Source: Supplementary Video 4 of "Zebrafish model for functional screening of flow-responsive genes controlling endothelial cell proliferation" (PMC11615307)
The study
The authors film endothelial cells in the intersegmental vessels (ISVs) of living zebrafish embryos, with or without blood flow, and knock down candidate genes with morpholinos to test whether they affect endothelial proliferation.

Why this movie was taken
It is the wnk1a morpholino condition with blood flow left intact (no tnnt2a morpholino). The listed line is Tg(fli1a:LifeAct-mClover; fli1a:nls-mCherry); only red is seen in the frames, nls-mCherry marking endothelial nuclei. One panel shows the embryo trunk, mounted in agarose, on a Zeiss LSM880 in Airyscan mode. The ISVs scored lie immediately dorsal to the yolk extension. Imaging ran from 54 to 70 h post fertilisation; the file has 45 frames, frame interval not stated. Scale bar 100 µm.

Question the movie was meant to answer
How often, if at all, do endothelial nuclei in the ISVs divide when wnk1a is knocked down and blood flow is present?

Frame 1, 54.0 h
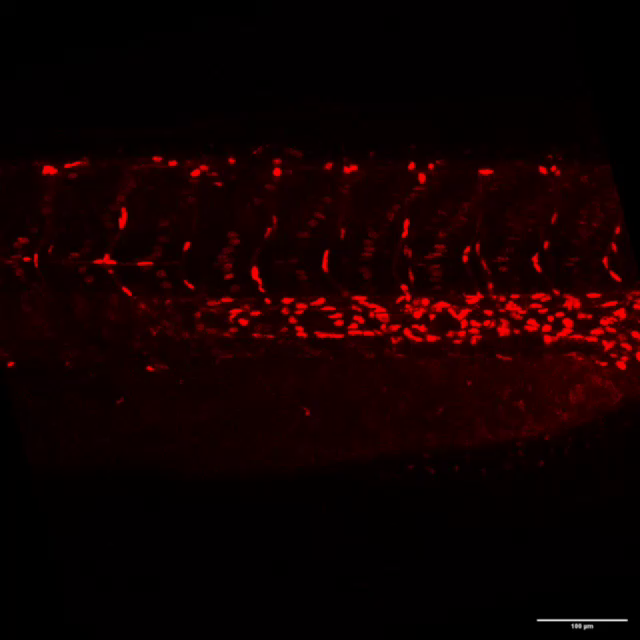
The trunk vasculature has already built its basic circuit. In the nls-mCherry signal, endothelial nuclei crowd the axial vessels (dorsal aorta and cardinal vein) just above the yolk extension. From there, intersegmental vessels (ISVs) climb between the somites to join the dorsal longitudinal anastomotic vessel, whose nuclei line the dorsal trunk. A few nuclei also lie along the horizontal myoseptum, possibly parachordal lymphatic precursors. The faint segmental nuclei between ISVs may be non-endothelial or deeper cells.

Normally the heart drives blood through these vessels, and wall shear stress acts on the endothelium. Wnk1 kinases regulate ion transport and act in angiogenesis; in earlier wnk1a morphants ISVs grew slowly at 33 h, although their endothelial cell number was similar to wild type (PMC4149531). The experiment asks whether wnk1a is needed for endothelial cells to divide while flow persists. Because the reporter is nuclear, mitosis should show as signal rounding or dispersing, followed by two daughter nuclei.

At 54 h, most ISVs carry only a few separate nuclei, many stretched along the vessel, as expected for flattened interphase endothelium. I see no clear mitotic figure, though closely apposed nuclei could be neighbours or recent sisters. ISV patterning looks broadly intact despite the presumed knockdown; flow itself is not visible.

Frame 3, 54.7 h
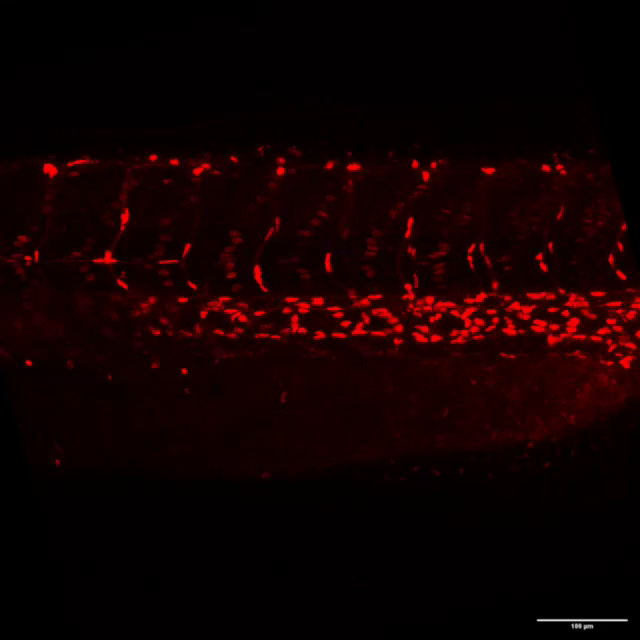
No ISV endothelial cell visibly divides in this interval. The nuclei keep their order along each vessel and stay elongated, with no rounding followed by a daughter pair. Two nuclei that sit close together in several ISVs were already paired at 54 h, so they don't count as new divisions. Forty minutes is too short to say whether wnk1a loss suppresses division.

The clearest behaviour is migration. A stretched nucleus on the horizontal myoseptum glides roughly 20-25 µm along it toward the neighbouring ISV, while its partner at the ISV crossing stays put. This strengthens the parachordal lymphatic reading: in other zebrafish work such precursors emerge from veins and crawl along the myoseptum, guided by motor axons and chemokines. Lineage is still unproven here.

Scattered labelled cells over the yolk change position between frames, probably motile myeloid cells, since fli1a is also active in some of these. More axial nuclei come into view at the dimmer end, and one mid-trunk ISV nucleus fades, likely through a focal shift rather than cell gain or loss.

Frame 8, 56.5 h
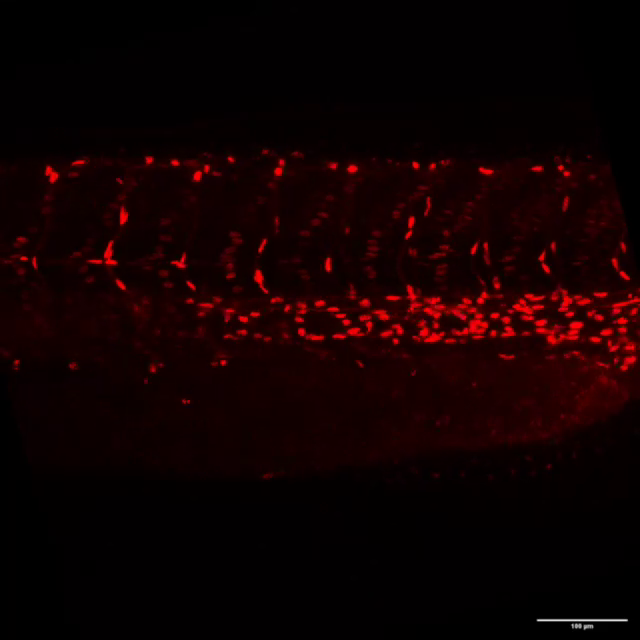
ISV endothelial cells are rearranging along their vessels rather than clearly dividing. In a mid-trunk ISV, a compact nucleus at the dorsal junction stretches as it enters the vessel and descends about 35 µm in under two hours. Nuclei in two other ISVs also slide ventrally, separating from neighbours they lay beside earlier, while an upper nucleus nearer the brighter end climbs about 10 µm. Other zebrafish work found endothelial cells polarised against flow in all ISVs but migrating only in venous ones, dorsally toward the dorsal longitudinal vessel (PMC6294260). These descents therefore do not fit a simple flow-directed scheme, and neither vessel identity nor flow is visible here.

In the same mid-trunk ISV, one long nuclear signal resolves into two end-to-end nuclei. It shows no rounding or condensation, spans the same length and already had a slight waist at 54 h, so two overlapping nuclei drawing apart is likelier than mitosis. A dorsal junction cluster that now looks double is similarly ambiguous.

The myoseptal nucleus has reached the neighbouring ISV, the kind of vessel lymphatic precursors use as a track in other studies.

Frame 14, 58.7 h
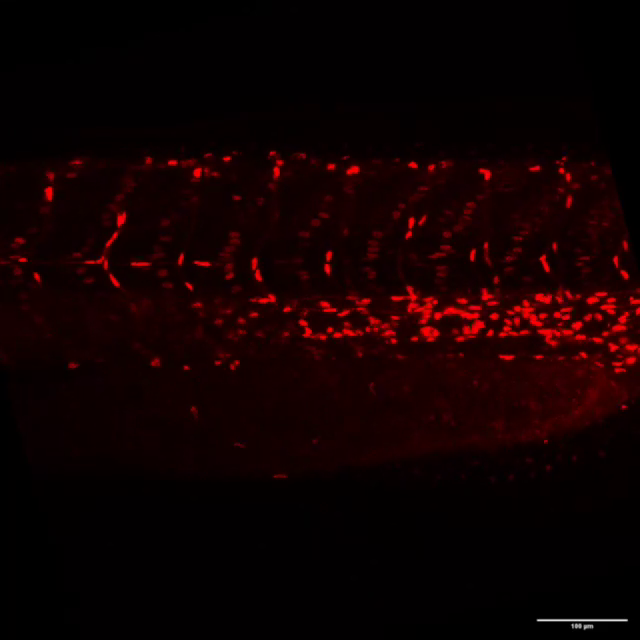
One ISV nuclear signal doubles in this interval, but division is unproven. A mid-trunk vessel holds one nucleus at myoseptum level, shortest at 56.5 h and longer by 57.6 h, then shows two stacked end to end at 58.0 h that persist to 58.7 h. That speed fits mitosis, but no condensed plate is caught. The pair together carries more signal than the single body did, as expected if a hidden neighbour slides out from an overlap, so both readings stay open.

Ventral migration continues. In the ISV nearest the dimmer end, a nucleus leaves the dorsal junction and drops about 17 µm, while the nucleus at the myoseptum slides a similar distance toward the axial vessels. Three ISVs further along, the upper nucleus descends about 22 µm onto its neighbour. Nuclear number per ISV can therefore change by cell movement alone.

The myoseptal cell did not turn onto the ISV it had reached, but passes it and continues along the myoseptum. A second elongated nucleus leaves the previous ISV crossing late and follows in the same direction, probably another lymphatic precursor.

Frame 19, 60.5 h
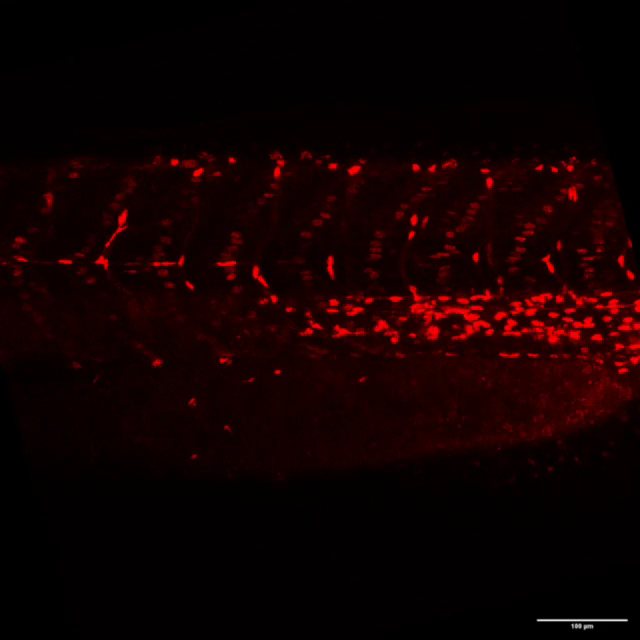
A probable lymphatic precursor on the myoseptum appears to divide, giving the clearest mitosis so far. The follower glides about 20 µm as a single nucleus, shortens from about 24 to 14 µm by 60.2 h, and at 60.5 h is replaced by two abutting nuclei, with no other nucleus on that stretch just before. Compaction followed at once by doubling fits mitosis, though a cell hidden at another depth is not excluded. If real, the presumed wnk1a knockdown has not blocked division in this population.

No ISV endothelial cell shows this sequence. The two stacked nuclei in the mid-trunk vessel merge again by 60.2 h, as expected if separate nuclei slide over one another. Near the brighter end, an upper nucleus descends roughly 17 µm and ends almost beside its neighbour, so the broad double signal is a meeting. One ISV over, a flat junction nucleus gives way to two unequal bodies by 59.8 h, the larger entering the vessel; together they exceed the original signal, so a hidden neighbour emerging is likelier than division.

The leading myoseptal cell advances about 24 µm beyond the ISV it passed, and a third nucleus moves about 33 µm the opposite way.

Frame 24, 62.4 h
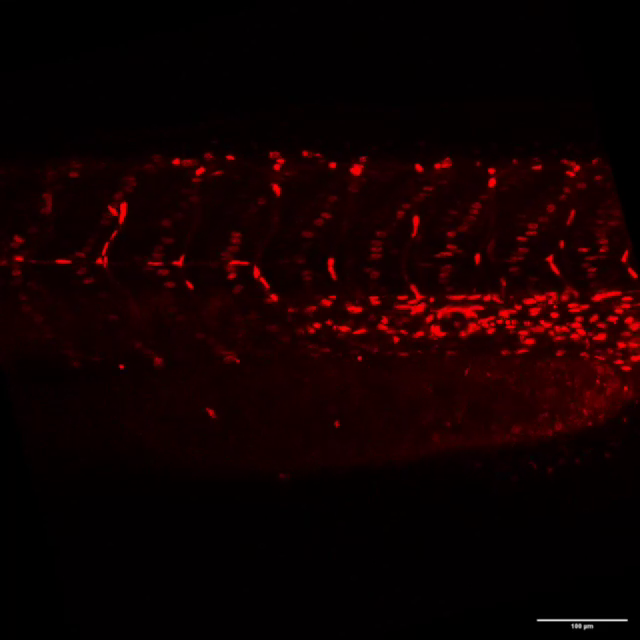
The presumed myoseptal sisters separate. By 61.3 h two compact nuclei lie about 33 µm apart, near-equal in signal and together matching their parent, which strengthens the mitosis reading; by 62.4 h they have lengthened and one rests beside the ISV. The cell leading toward the brighter end advances about 11 µm, while the one moving the other way nearly stalls.

ISV endothelial nuclei are still redistributing. In the second ISV from the dimmer end, a slender body appears beside the thick upper signal at 62.4 h. Fast doubling fits mitosis, but that signal is large enough to hold several nuclei, no condensed stage is caught, and a neighbour emerging from overlap is possible.

At another dorsal junction, an elongated nucleus becomes a small and a large body at 61.6 h, and the large one descends to about 20 µm below its earlier position by 62.4 h. The two are unequal and exceed the original signal, so a concealed partner is likelier than division. Further along, two stacked nuclei merge into one elongated signal, showing that overlap can mimic loss as well as gain. Near the brighter end, the meeting pair passes end to end and becomes one slender signal about 25 µm further ventral.

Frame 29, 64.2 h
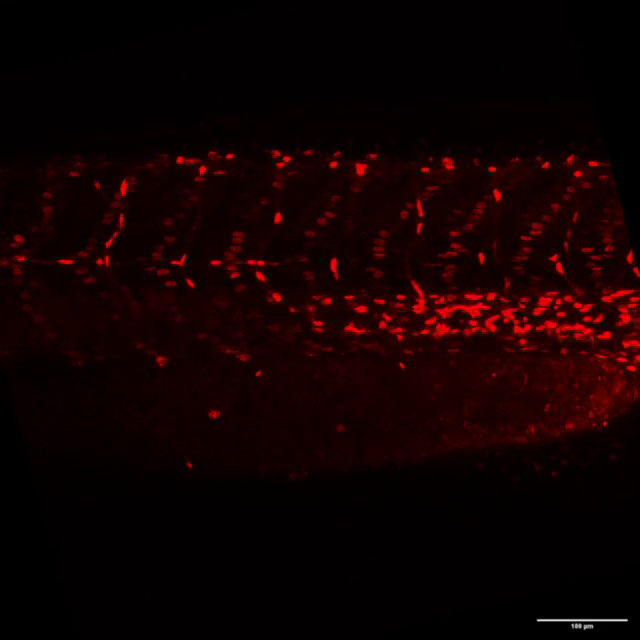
A second probable myoseptal division begins as the interval closes. The leading lymphatic precursor crosses beneath an ISV as one long nucleus until 63.8 h, then shows two compact, abutting bodies with a faint trailing extension at 64.2 h, much like the doubling at 60.5 h. Two cells sliding apart is not yet excluded. One of the earlier presumed sisters passes its ISV and moves about 40 µm toward the brighter end.

The 62.4 h candidate in the second ISV from the dimmer end now looks unlikely: one body leaves the vessel, moving roughly 30 µm dorsally and dimming, more like a separate motile cell than a settled daughter. The remaining signal resolves into two nuclei as the upper slides dorsally, so overlap still confuses the count.

In the mid-trunk ISV whose two stacked nuclei merged at 62.4 h, the same pair parts again, notched by 63.1 h and separated by a gap at 64.2 h. These nuclei were distinct for hours before merging, so this is not a new division.

Ventral migration persists: a mid-trunk nucleus descends another 30 µm, and a dorsal junction nucleus near the brighter end advances about 13 µm from its partner. No ISV division is confirmed.

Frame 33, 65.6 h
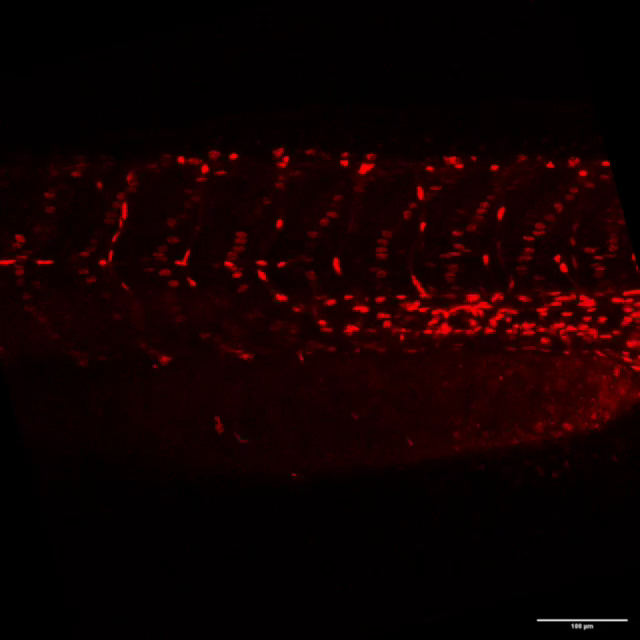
The second myoseptal pair separates, supporting a lymphatic precursor division. Its two compact nuclei lie about 16 µm apart at 64.5 h and 22 µm apart by 65.6 h, near-equal in signal and together matching the single nucleus before. In other zebrafish work, about a quarter of untreated lymphatic precursors divided during comparable time-lapses (PMC9042226), so such events are expected here.

No ISV division is confirmed. In the mid-trunk ISV whose pair parted at 64.2 h, the upper nucleus migrates about 16 µm dorsally while its partner stays nearly still, widening their spacing to roughly 35-40 µm. One ISV closer to the brighter end shows the opposite movement: its upper nucleus descends about 20 µm, mostly before 64.9 h, then slows. Dorsal movement would fit migration against flow in a venous ISV, but an earlier study saw no migration in arterial ISVs (PMC6294260), so the descent needs another explanation. In the next ISV, a pointed double signal resolves into two compact nuclei; both were already discernible, so this is probably separation.

Other myoseptal cells remain motile. One advances roughly 25 µm toward the dimmer end, while another moves about 15-20 µm the other way.

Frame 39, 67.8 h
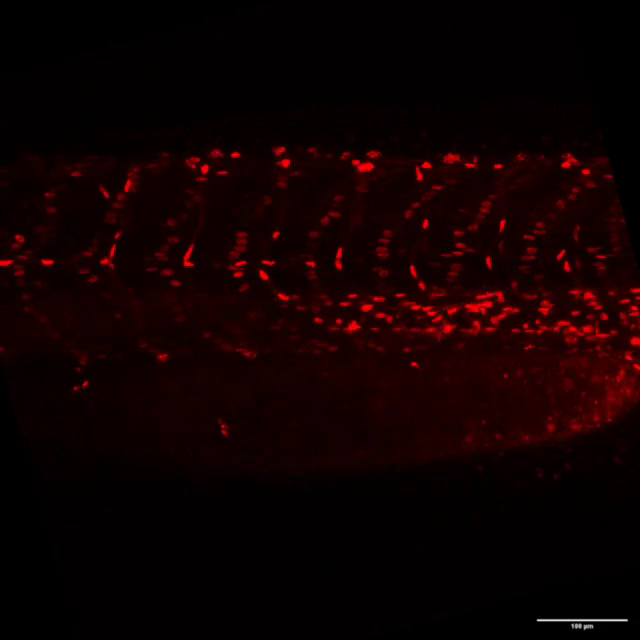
No ISV endothelial cell convincingly divides, though several signals change number. At the ventral base of a vessel toward the brighter end, one long signal stretches, is notched by 66.7 h and lies as two nuclei about 19 µm apart from 67.1 h. The slow stretching without rounding favours overlapping neighbours sliding apart. In the next ISV toward the dimmer end, the nucleus at myoseptum level is compact at 66.7-67.1 h, then lengthens and is notched by 67.8 h. Compaction before doubling makes mitosis possible, but this vessel earlier held a resolved pair, so two overlapping nuclei remain likelier.

In the third ISV from the dimmer end, the nucleus below the myoseptum rises toward the crossing at 66.7 h and is no longer separate at 67.1 h. It has probably climbed behind the nuclei there, where the myoseptal nucleus briefly looks round.

In the vessel with the basal pair, the upper nucleus climbs about 22 µm to the dorsal junction, briefly compact near 66.4-66.7 h but yielding no clear daughters. The next ISV's upper nucleus descends roughly 14 µm. Near the dimmer end, two slender bodies diverge in a V, and one leaves the ISV. One myoseptal cell travels about 31 µm toward the brighter end.

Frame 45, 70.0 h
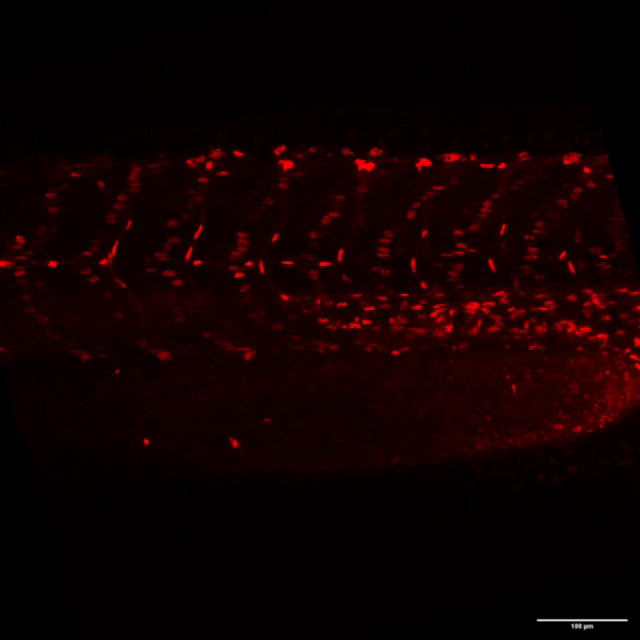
No ISV endothelial cell shows a convincing mitosis in this last interval. In the third ISV from the dimmer end, one long signal stretches dorsally and resolves into two end-to-end nuclei by 69.6-70 h, about 25 µm apart. With the myoseptal nucleus beside them they make three, the number present before the lower nucleus reached the crossing, and their summed signal is unchanged, so no division is needed. One vessel nearer the dimmer end, the upper nucleus climbs roughly 15-20 µm.

In a mid-trunk ISV, the notched signal at myoseptum level becomes two nuclei that separate to nearly 30 µm, the lower sliding ventrally and dimming as a myoseptal cell arrives beside the vessel. The slow separation fits neighbours drawing apart, though sisters are not excluded.

The pair at a ventral base persists, its spacing growing to about 25 µm, while the upper nucleus in that ISV joins the dorsal junction cluster.

Across 16 hours, ISV doublings stay ambiguous and none is a confirmed mitosis, whereas two probable divisions occur among myoseptal cells. ISV division therefore appears rare, but without a flow-intact control this cannot be attributed to wnk1a loss.

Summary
By 54 h, the trunk already has a patterned circuit. ISVs link the axial vessels to the dorsal longitudinal vessel, and each carries only a few nls-mCherry nuclei. Over 16 h, the ISV endothelium mainly rearranges. Nuclei leave dorsal junctions and descend: two that lie near the junctions at 62.4 h are about 50 µm further ventral by 70.0 h. Others climb, and one rejoins its junction at 67.8-70 h. Several signals split, merge or separate again (56.5-70 h), mostly without a rounded stage, so sliding neighbours explain most of them better than mitosis. Nuclear numbers between junctions show no obvious net rise, although migration and signal loss limit this count: axial nuclei at the dimmer end fade from about 55 h onward.

Along the horizontal myoseptum, probable lymphatic precursors glide past ISVs, spread both ways and probably divide twice (60.2-60.9 h and 63.8-64.5 h). Each time, one nucleus gives way to two compact, abutting nuclei of near-equal signal that then part. Neither flow nor knockdown is visible, so their roles cannot be separated here.

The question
Partly. I can confirm no ISV endothelial division between 54 and 70 h, so clear divisions appear rare or absent. Zero is not established. The main ISV candidates are at 58.0, 62.4, 67.1, 67.8 and 69.6 h, with two more doublings at dorsal junctions (59.5-59.8 and 61.6 h). The 58.0 h pair merged by 60.2 h, and the same vessel shows two nuclei again from 67.8 h. One body of the 62.4 h pair left its vessel. The pair that parts at 64.2 h had already been distinct from 56.2 to 61.6 h. The 69.6 h doubling follows another nucleus entering that crossing, with total signal unchanged. Both junction doublings exceed the original signal, favouring hidden neighbours. The 67.1 and 67.8 h pairs remain compatible with sisters. The myoseptal events show that this sampling can catch compaction and separation, but a division between frames, or hidden by overlap, could be missed. For scale, the same kind of imaging in embryos without knockdown found about nine ISV divisions per embryo at 29-45 h (PMC9944168), a younger stage and so not a matched control. With treatment inferred from file order, the movie cannot show that wnk1a loss lowers proliferation.

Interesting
First, ISV nuclei move in opposite directions in different vessels. Dorsal movement fits the known upstream migration in venous ISVs, but that study found no migration in arterial ISVs (PMC6294260), so the frequent descents from dorsal junctions are unexplained. I am confident of the movement, but not of its cause. Tracking nuclei with an arterial reporter and blood-cell imaging, in control and wnk1a morphants, with and without tnnt2a knockdown, would test it.

Second, myoseptal cells keep moving, and probably dividing, while no ISV division is confirmed in the same embryo. If the knockdown worked, wnk1a may be dispensable for these cells. Movement is clear, the two divisions are likely, and lymphatic identity is only moderately likely. A lymphatic reporter (lyve1b or prox1a), with control morphants and a wnk1a mutant, would test this.

Third, rows of weaker nuclei between ISVs become more conspicuous by 62.4-70 h toward the brighter end and follow the chevron of the somites. They may be tenocytes, which line the V-shaped myotendinous junctions at this age (PMC6235400), with reporter activity, though improved focus could contribute. Confidence in identity is low. Co-imaging a vessel-restricted (kdrl) reporter and a tenocyte marker would identify them and prevent miscounting as endothelium.

